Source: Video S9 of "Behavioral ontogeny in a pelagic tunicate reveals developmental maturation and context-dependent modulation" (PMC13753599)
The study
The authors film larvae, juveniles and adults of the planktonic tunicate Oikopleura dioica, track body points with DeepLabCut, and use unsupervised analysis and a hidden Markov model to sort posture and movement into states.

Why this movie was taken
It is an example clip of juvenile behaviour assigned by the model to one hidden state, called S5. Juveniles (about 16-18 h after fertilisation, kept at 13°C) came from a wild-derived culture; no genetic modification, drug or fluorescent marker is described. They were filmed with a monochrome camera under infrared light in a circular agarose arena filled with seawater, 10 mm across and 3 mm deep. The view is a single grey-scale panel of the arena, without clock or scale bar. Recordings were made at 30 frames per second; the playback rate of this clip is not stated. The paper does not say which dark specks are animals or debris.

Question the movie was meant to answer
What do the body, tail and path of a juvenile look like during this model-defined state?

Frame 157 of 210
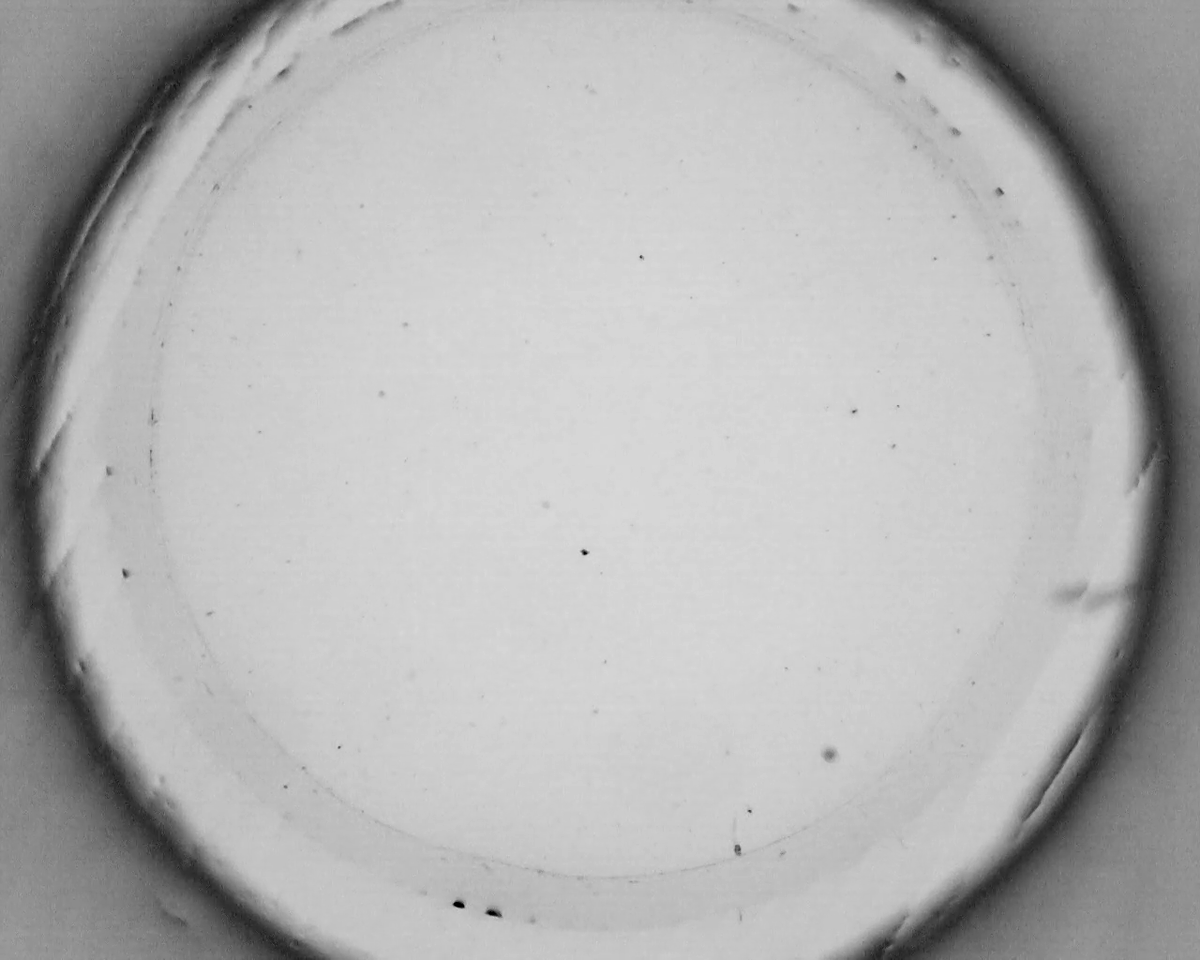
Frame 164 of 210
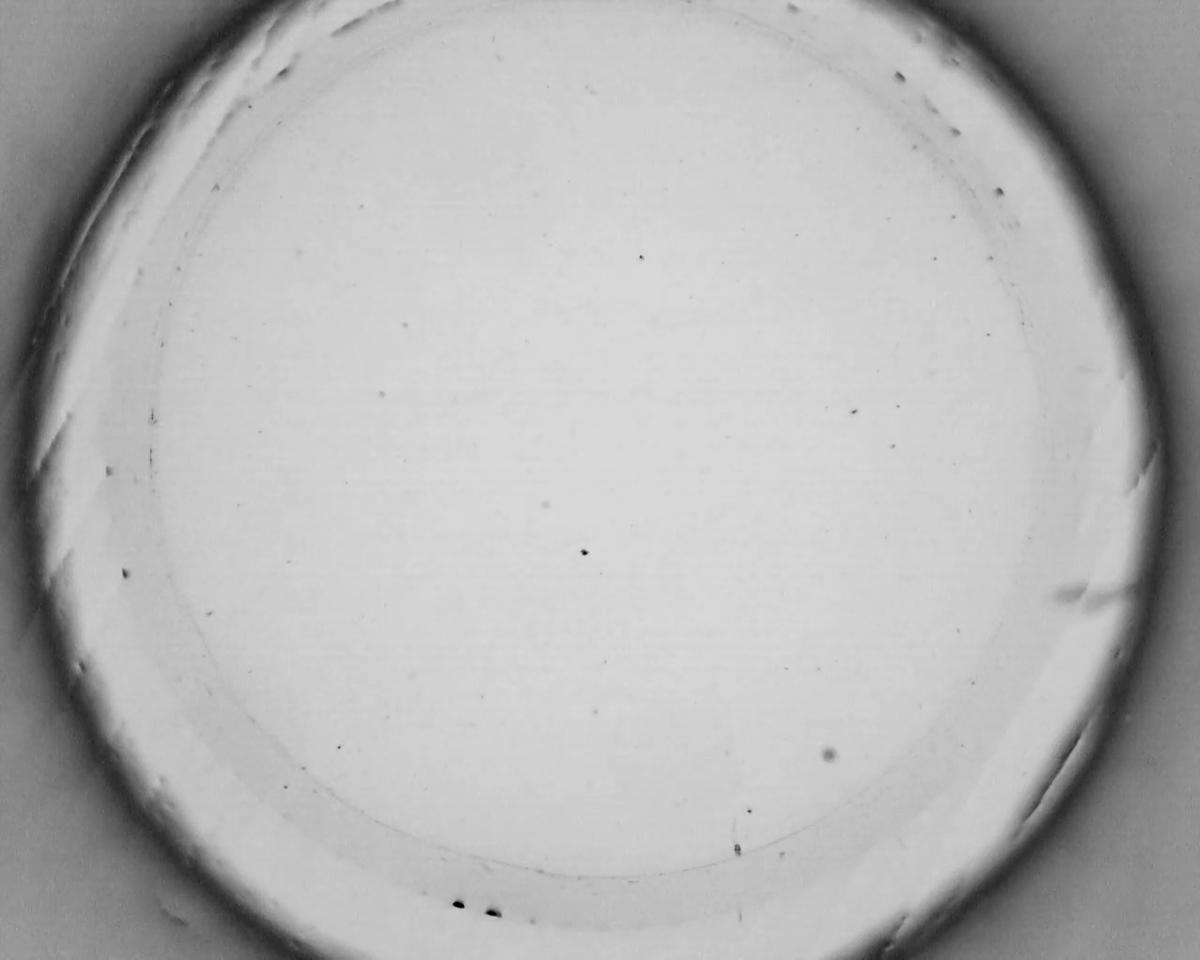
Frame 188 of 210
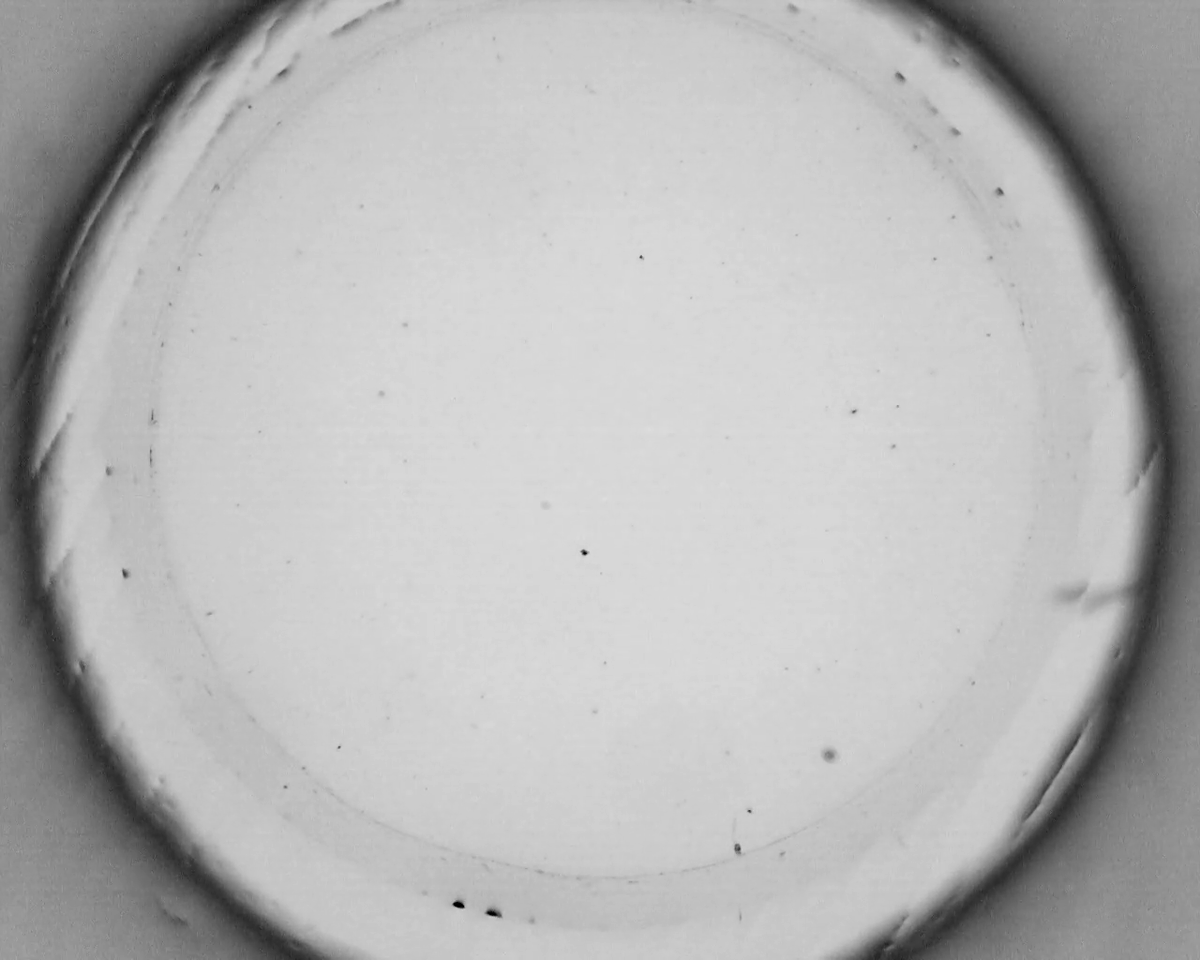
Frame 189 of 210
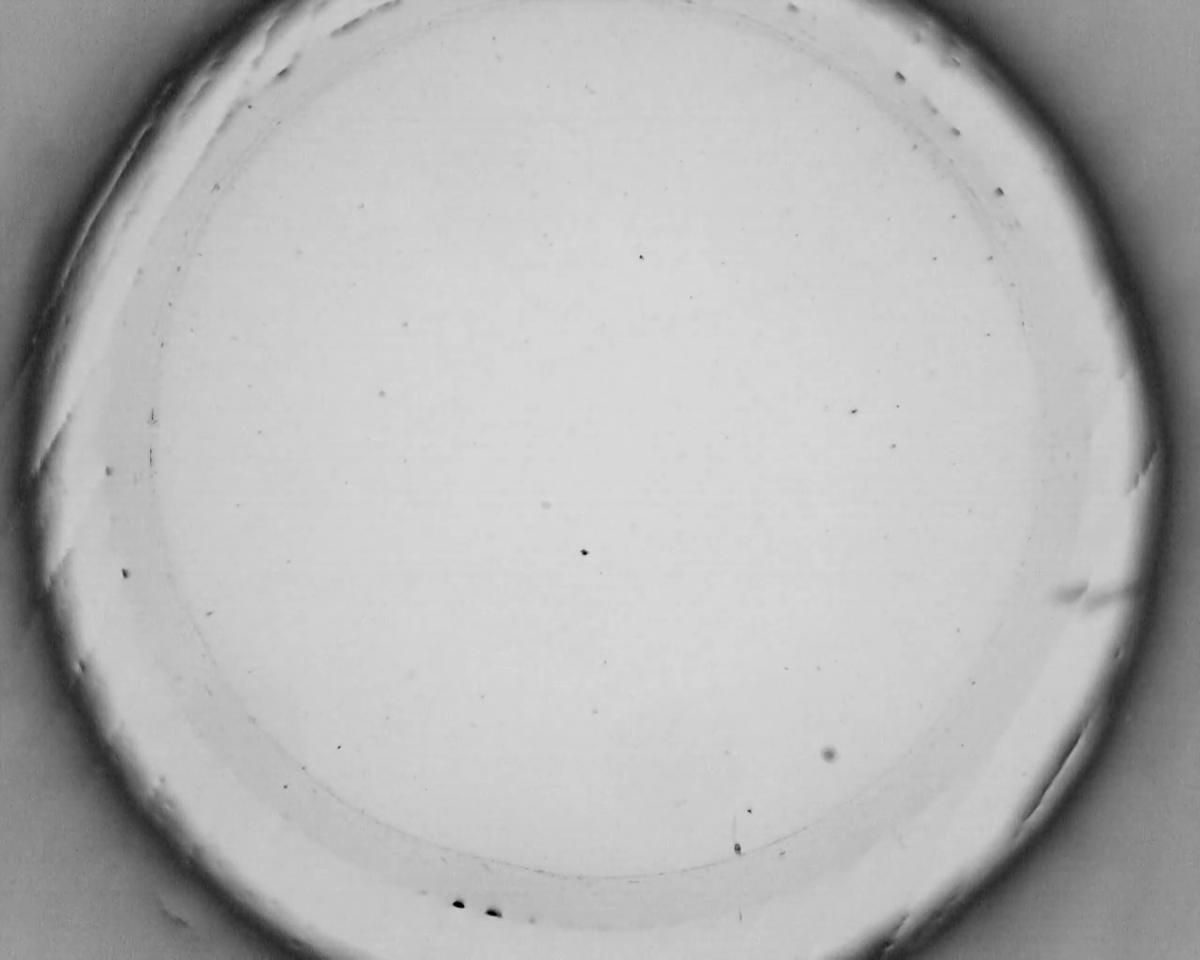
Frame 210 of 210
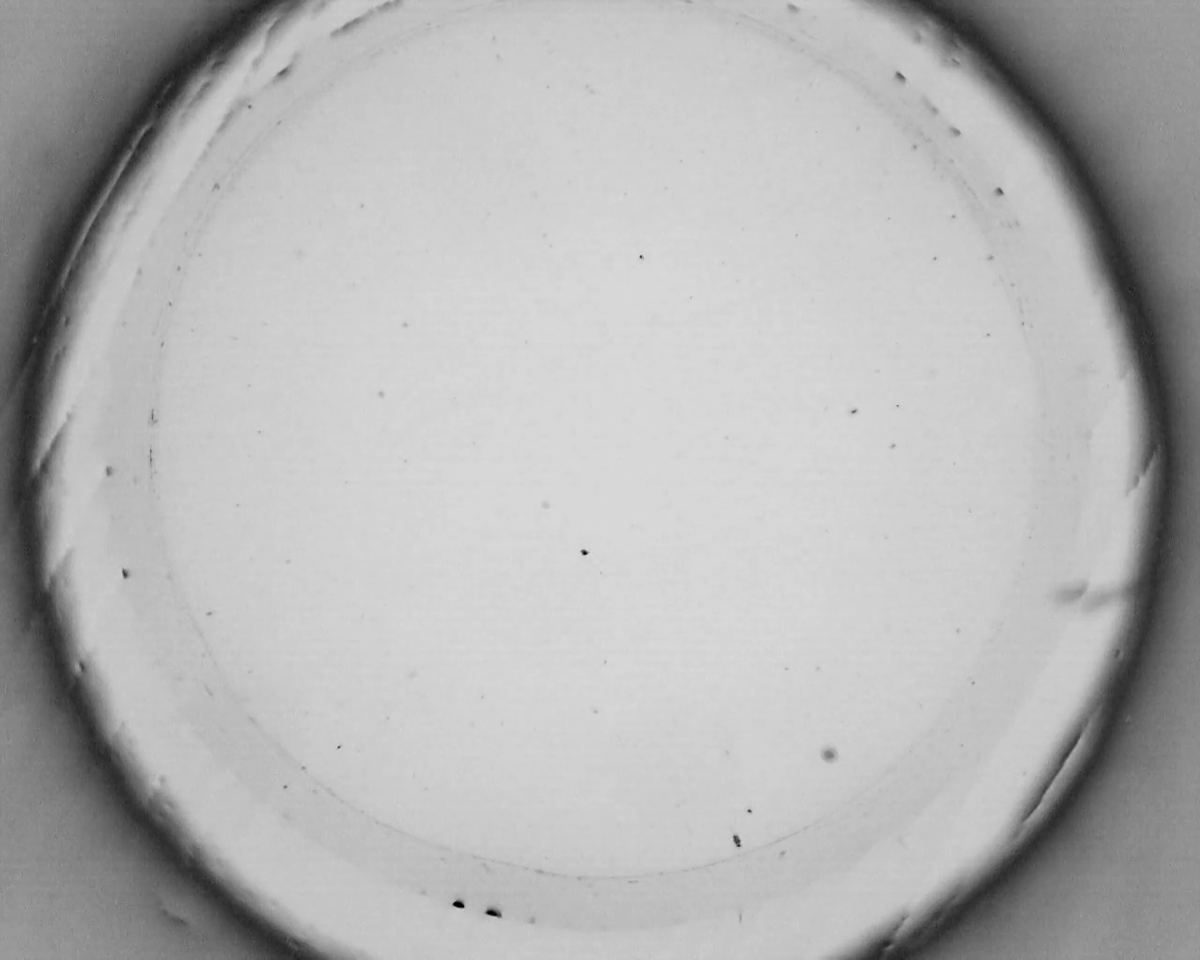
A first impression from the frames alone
Full-amplitude tail hook within one frame after about 6.9 s without a beat. Seen: through frame 208 the tail is extended and gently bowed. At frame 209 it is a sharp hook folded over the trunk, and the trunk has jumped about 60-80 µm, while the debris stays fixed. No small build-up strokes and no external trigger are visible. Inference: a near-synchronous burst to one tail muscle band, rather than a rhythm that grows in amplitude. It could be a spontaneous start of swimming, a single reset flick, or a response to an unseen touch or vibration. The movie ends two frames later, so these are not separated. The onset could be faster than 33 ms if frames are consecutive recording frames.

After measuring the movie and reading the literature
Resting tunicate jerks into motion within one frame
After about 13 seconds of almost motionless rest that followed a swim, one young planktonic tunicate snapped its tail into a hook and jerked tail-first by over half its trunk length within one video frame; this is probably an ordinary restart of swimming seen with a camera too slow to time it, but the clip ends one frame later.

What cannot be tested comes first: the file ends one frame after the flick, so continued beating, which the favoured explanation needs, cannot be checked, and 30 frames per second cannot separate a synchronous muscle burst from a fast travelling bend.

The event itself is real, in one animal, once. For 208 frames the juvenile hangs near the lower rim with a gently bowed tail, creeping tailward by 0.026 px per frame. At frame 209 the tail is a dark hook at the tail-side end of the trunk and the trunk has jumped tailward: 7.6-10.9 px by centroid, depending on threshold, or about 6-8 px by its mouth-side edge, which is less affected by the folded tail. The largest earlier step was 0.54 px. Debris stays still. No growing tail movement is seen in frames 201-208, within the limits of a faint tail.

The reported pause is too short because the clip starts inside it. Video S8, labelled as state S4, is the same recording: its frames 211-417 are frames 1-207 here (r=0.986 for light fluctuations at a lag of 210 frames). S8 opens with about 21 frames of swimming. The rest lasted about 13.2 s and followed swimming.

The best reading, inferred, is the first stroke of another ordinary bout. Among the movies opened, one independent onset could be resolved, in S10: after about 0.4 s of rest the trunk jumps tailward and activity continues. That supports the reading, but the rest is short and a small tail movement comes one frame before the jump, which speaks against an always abrupt start. Thus 1 of 2 onsets lacks a precursor, and 1 of 2 shows continuation. The partial return at frame 210 fits a lone flick as well. S7 and S11 contain no onset; S2 was too coarse.

The paper reports swimming bouts in general. Figures S2, S5, S6, S7, S8 and S9 show no single onset or pause length, and coordinates for the model were downsampled to 6 Hz. The nearest papers opened cover adult tail kinematics and Ciona flicks; the most relevant older study could not be found.

A side result is firmer than the finding: 207 frames illustrate both S4 and S5, and S5, called active tail-beating, has about the lowest fraction active in Figure S9A. Why is unknown; a clipping choice or file error would both fit.

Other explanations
1. Lone reset or posture flick: not excluded, same two frames fit, partial return at 210. About 0.2. 2. Response to an unseen touch or vibration: the paper mentions escape responses through Langerhans cells; against it, no approaching object and still debris, but weak vibration or flow would not show. About 0.12. 3. Missing frames, splice or stage knock: debris fixed, creep continuous to 208 and light fluctuations align with S8 up to 207; a lost frame exactly between 208 and 209 cannot be tested. About 0.03. The reader's mechanism (near-synchronous burst to one muscle band rather than a growing rhythm) needs high-speed film and muscle or motor-neuron recording; neither can be run here, so it is untested.

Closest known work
Nearest: PMC13753599 (source, opened) - same animals, swimming bouts in general; no onset timing found. PMC10688231 (opened, passages) - high-speed tail kinematics of O. dioica, filtering with intermittent tail arrests and one free-swimming individual; the restart after rest is not described in passages read. PMC9880257 (opened, passages) - Ciona early one-sided tail flicks and alternating swimming tied to motor neurons; bursts at about 20 s intervals cited there; another tunicate and stage. The Kreneisz and Glover study of O. dioica tail movements, cited by the source, was not found in the collection and may already describe bout starts. Left as new: at most one timed pause and one abrupt restart.

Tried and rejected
First crop missed the animal; one debris box was misplaced and gave no signal, so the two-dot debris was used. My earlier statement that the reader's 60-80 um was too small is withdrawn: it depended on one threshold. 'About its own trunk length' is withdrawn too. Tail build-up search found none, with a faint tail and two unusable row blocks. S7 and S11 did not overlap in time (best r 0.32). S2 is another recording and too coarsely decoded. Measurements against the bout reading: partial return at 210, short S10 rest, S10 precursor frame.

